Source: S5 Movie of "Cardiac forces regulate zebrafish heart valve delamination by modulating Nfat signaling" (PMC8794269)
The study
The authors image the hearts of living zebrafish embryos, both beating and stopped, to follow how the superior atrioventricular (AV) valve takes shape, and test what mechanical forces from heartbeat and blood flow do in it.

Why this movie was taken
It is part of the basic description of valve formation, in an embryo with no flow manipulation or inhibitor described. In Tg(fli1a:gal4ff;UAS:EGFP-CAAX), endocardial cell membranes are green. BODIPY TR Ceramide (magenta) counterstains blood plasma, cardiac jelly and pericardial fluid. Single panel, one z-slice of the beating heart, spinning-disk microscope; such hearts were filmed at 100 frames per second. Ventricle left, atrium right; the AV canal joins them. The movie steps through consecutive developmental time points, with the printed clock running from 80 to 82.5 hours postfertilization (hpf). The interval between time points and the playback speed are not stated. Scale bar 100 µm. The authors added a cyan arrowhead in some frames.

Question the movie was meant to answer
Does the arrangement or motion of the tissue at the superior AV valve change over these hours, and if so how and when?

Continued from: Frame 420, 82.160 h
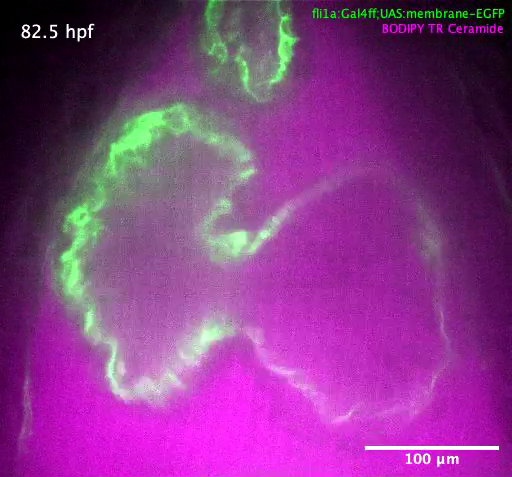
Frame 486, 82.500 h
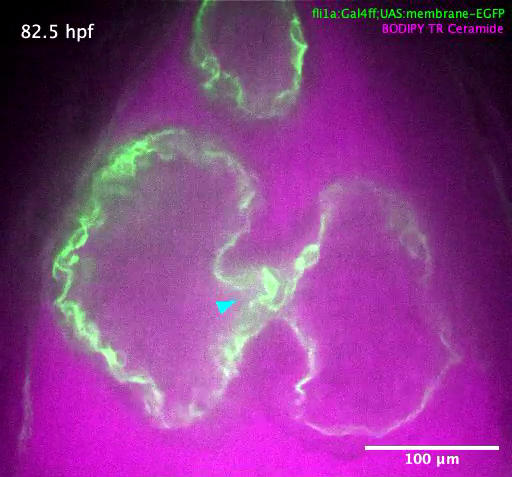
The superior valve repeats its cycle several times at 82.5 hpf, and the movie ends in ventricular ejection with the canal closed. At closure it meets the inferior wall with the atrium nearly emptied, the ventricle full and the outflow tract still collapsed. The tract then distends, and the bright cells narrow from a block to an atrial-side crescent as the ventricle empties. Atrial contraction reopens the canal and regroups them into a rounded cluster against the wall.

The crescent returns at the same phase of each beat, with the space behind it, so the two-layered closed form is reproducible. The haze in that space probably comes from leaflet membranes out of focus, because its ceramide level is that of plasma. The arrowhead points into the mouth of the space, below the wall lining, where ventricular blood can probably enter behind the leaflet.

From 80 to 82.5 hpf, then, pumping and closure stay similar, while the superior cushion changes from a solid attached clump to a cell layer that lifts off the canal wall in every ejection. This fits delamination, in which the two-layered cushion splits to release a leaflet (PMC13025464). The leaflet's edge moves with the cushion rather than flapping freely in this slice, and a changed viewing plane may add to the difference.

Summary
The atrium contracts and fills the ventricle through the AV canal, then the ventricle ejects into the outflow tract. Endocardial cells on the superior canal wall form an attached cushion that works as a reversible plug. It meets the inferior wall as atrial contraction ends, before visible ejection. It stays there as the ventricle empties, and swings back into the ventricle abruptly next to a well-filled atrium.

From 80 to 81 hpf the cushion is a solid clump, and the endocardial sheet lining the ventricular side of the canal wall runs straight into it. During ejection its bright cells sit beside a small hollow, on their atrial side at 80.5 and 81 hpf. At 81.5 hpf a different, weakly labelled cleft appears in ejection on the ventricular side, between the cells and the wall lining. By 82 hpf it is larger and shows earlier in ejection. At 82.5 hpf the cells form an atrial-side crescent with a broad space behind it through most of closure. The space closes whenever the canal opens.

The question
Yes: the superior AV valve changes its arrangement, from a solid cushion (80 to 81 hpf) to a cell layer that separates from the canal wall in every ejection. The split first shows at 81.5 hpf and widens by 82.5 hpf, so it takes about an hour. Compare matched ejection frames at 80.608, 80.959, 81.428 and 82.139 h. The cleft's ceramide level matches ventricular plasma and exceeds that of the wall, so it is probably blood-filled. The authors' arrowheads appear only from 81.5 hpf, at its mouth, and in their other movies mark where layers separate. A control heart at 80 hpf in the same study shows the same anatomy, with a larger plasma-filled gap behind the leaflet. This is best read as delamination, in which the two-layered cushion splits to release a leaflet, in under an hour according to the same group's later review (PMC13025464). The motion changes accordingly: cells and wall, which moved as one mass, now part during ejection and come together at opening. The basic swing and closure persist. One slice of one heart, shifting between time points, cannot show whether the split is complete across the valve, and individual cells were not followed.

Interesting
1. The cushion meets the inferior wall while the ventricle is full and the outflow tract narrow. Canal contraction or atrial relaxation may start closure before ejection pressure builds. The order is well supported, the cause is not; calcium imaging of canal myocardium with pressure or flow measurements could test it.

2. The beat shortens by about 28%, from 25.6 to 18.5 frames, or roughly 260 to 185 ms if every 100-per-second camera frame is shown. The largest step is between 80 and 80.5 hpf, before the split appears. This could be warming, changing anaesthesia or maturation, and faster beating could alter forces on the cushion. Confidence in the cause is low; timestamped recordings from several embryos at controlled temperature, with or without pacing, would test it.

3. Atrial endocardium folds into spikes as the atrium contracts and smooths as it fills, so the lining probably buckles as the myocardium shortens. Folding is clear in this slice, but fixed attachments are not excluded. Imaging both layers in fast 3D, with cardiac jelly reduced, could show how they are coupled.

